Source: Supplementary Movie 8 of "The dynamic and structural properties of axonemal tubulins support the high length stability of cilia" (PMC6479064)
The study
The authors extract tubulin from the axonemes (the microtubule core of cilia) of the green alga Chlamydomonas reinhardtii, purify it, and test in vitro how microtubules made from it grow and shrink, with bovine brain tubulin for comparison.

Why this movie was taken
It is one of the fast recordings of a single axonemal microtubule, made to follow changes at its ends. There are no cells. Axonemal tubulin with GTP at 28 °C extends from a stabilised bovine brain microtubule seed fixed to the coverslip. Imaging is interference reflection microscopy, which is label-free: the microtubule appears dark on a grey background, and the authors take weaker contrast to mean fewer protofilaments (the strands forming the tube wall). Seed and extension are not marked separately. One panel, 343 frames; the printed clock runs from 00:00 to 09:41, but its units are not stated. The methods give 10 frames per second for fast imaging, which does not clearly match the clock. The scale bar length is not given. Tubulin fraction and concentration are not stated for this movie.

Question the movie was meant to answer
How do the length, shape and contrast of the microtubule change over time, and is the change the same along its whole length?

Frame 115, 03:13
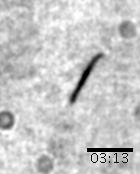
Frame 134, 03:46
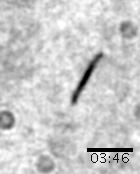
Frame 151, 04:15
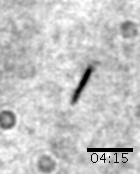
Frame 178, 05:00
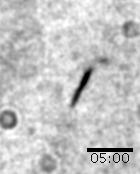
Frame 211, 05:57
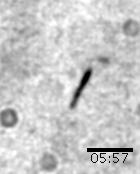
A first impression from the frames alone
A catastrophe that looks incomplete: a faint curved strand remains or regrows at once, then elongates without becoming a tube. Seen: the strong extension disappears within about two frames (clock 03:58 to 04:01). A very faint, sharply curved wisp is barely visible at 04:01 and clear from 04:04. It changes little until about 04:30, then reaches farther and is continuous with the rod at 04:57 (frame 176), still without strong contrast. Known: in the usual picture, all protofilaments peel and shorten together, and regrowth restores a closed tube. Inference: some protofilaments may have survived when the rest were lost, or a few nucleated at once, and then added tubulin as an open curved sheet. If so, loss of part of the wall and loss of length can be separate steps for axonemal tubulin.

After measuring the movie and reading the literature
Faint curved strand left after microtubule collapse
In this one recorded collapse, a short faint curved strand is left at the end of a microtubule made of ciliary tubulin and later reaches outward; the authors already report this, and a later flip from dark to bright beside the strand warns that faintness need not mean fewer strands in the wall.

What cannot be tested comes first. This is one event, in one microtubule, with no height readout and no contrast calibration, so the number of protofilaments, and survival as opposed to regrowth within a 1.7 s frame interval, are inferences.

The observation itself holds. The dark curved extension collapses between frames 141 and 143. In frame 142 it is still in place at about a quarter to a half of its excess contrast; in 143 its path is at background. A faint strand then lies beyond the rod in a new direction. Its middle part is darker than a mirror-image path in 16 of 16 frames from 143 to 158 and in 34 of 34 from 143 to 176, and a search around the end finds it at 0.29 of shaft contrast in 144-150 (p=0.027), against 0.02 at the opposite end of the rod. Frame 143 alone is borderline (p=0.060), and over half of the signal closest to the rod is end blur or background. The far part appears only from about frame 163. The first reader's refutation, no wisp before 04:30, is not met.

So a long strand did not persist; a short curved stub did, or formed within a frame or two. It hardly moves until about 158, then reaches outward at 0.53-0.56 px per frame at every threshold. With an assumed 3 um bar and min:s clock, this is about eight times the paper's mean growth at 9 uM. It could be a fast growth phase or an existing strand settling to the glass.

Faintness is not a safe count of protofilaments here. In 177-180 the strand's base fades while its far end stays dark, and after about 312 the gap is brighter than background. Such reversal normally points to height (established knowledge), unless a particle landed. A reviewer raised bending out of plane; the authors' TIRF and TEM support sheets in general but do not test this event.

A dim end follows shortening in two of three other axonemal movies: movie 7 clearly in frames 75-80 though not in 71-72, movie 6 by eye, movie 4 not at all. Three bovine catastrophes show no significant residue, but the test has little power, so nothing here shows that the effect is special to axonemal tubulin.

The idea is the authors' own: the movie's title, the Results and Fig. 5 all say that some protofilaments survive catastrophe. Supplementary Fig. 5 covers curved tips during growth, not this event. Curved or incomplete ends are also known with kinesin-5 and with drugs. New here are only timing, a rate and a caution.

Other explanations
1. Lifted or tilted tube or sheet, dim because of height. For: the base fades in 177-180 while the far end stays dark, and the gap turns bright after about 312; bright patches beside another microtubule in movie 6; a reviewer raised this. Against: fade and inversion come later; TIRF and TEM support sheets in general; a landed particle could make the bright spot. About 0.35 as main cause of dimness. Untested.
2. All protofilaments lost, a few renucleated at once. For: old path at background in frame 143, frame 143 only borderline, new direction. Against: roughly 0.3-0.5 um (assumed scale) in one or two frames is far above the paper's mean growth of 0.15 um/min, although fast phases exist. About 0.3.
3. Late reach is an existing strand settling to the glass, not tubulin addition. For: about 8 times mean growth at 9 uM, then no further advance (-0.03 px/frame, 181-300). Against: the paper reports fast phases, and this movie's concentration is unknown. About 0.4, late phase only.
4. Noise, drift or rod-end blur alone. Against: mirror path, opposite end and pooled searches. For: frame 143 alone. About 0.05 for 144-158; negligible for 163-176.
The rivals cover different phases and do not sum to one.

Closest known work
Nearest: PMC6479064 (source, opened): same movie and same claim of surviving protofilaments and templated regrowth. Left as new: only frame timing, near-total loss of the old path, late reach rate, and the contrast inversion as a caution.
PMC4600729 (opened at passages): kinesin-5 makes long curved or split growing plus ends that straighten and anneal; needs a motor and concerns growth, not remnants.
PMC8713758 (opened at passages): drug-induced incomplete tubes act as stable rescue sites, and stalled protofilaments regrow as a second comet; needs drugs, fluorescence readout.
PMC12170345 (opened at passages): ciliary tip proteins slow growth and reduce protofilament flaring by cryo-tomography; needs added proteins.
PMC11451753 (opened at passages): explains microtubule IRM as interference of scattered and reflected light; no protofilament calibration in the passages read.

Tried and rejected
Rigid sliding of the rod: rejected, because the interior pattern stays fixed in the axial kymograph (automatic shift estimates for late frames disagreed and were unreliable). My earlier stub z-scores alone: downgraded, because a mirror path gives 43 of the stub's 68. "Bovine ends are clean": downgraded to no significant residue with low power. Early distal excess: rejected as static background. Bovine lines that missed the microtubule: line C, line B (corrected in 39). First bovine script failed. Movie 6 end tracking failed.

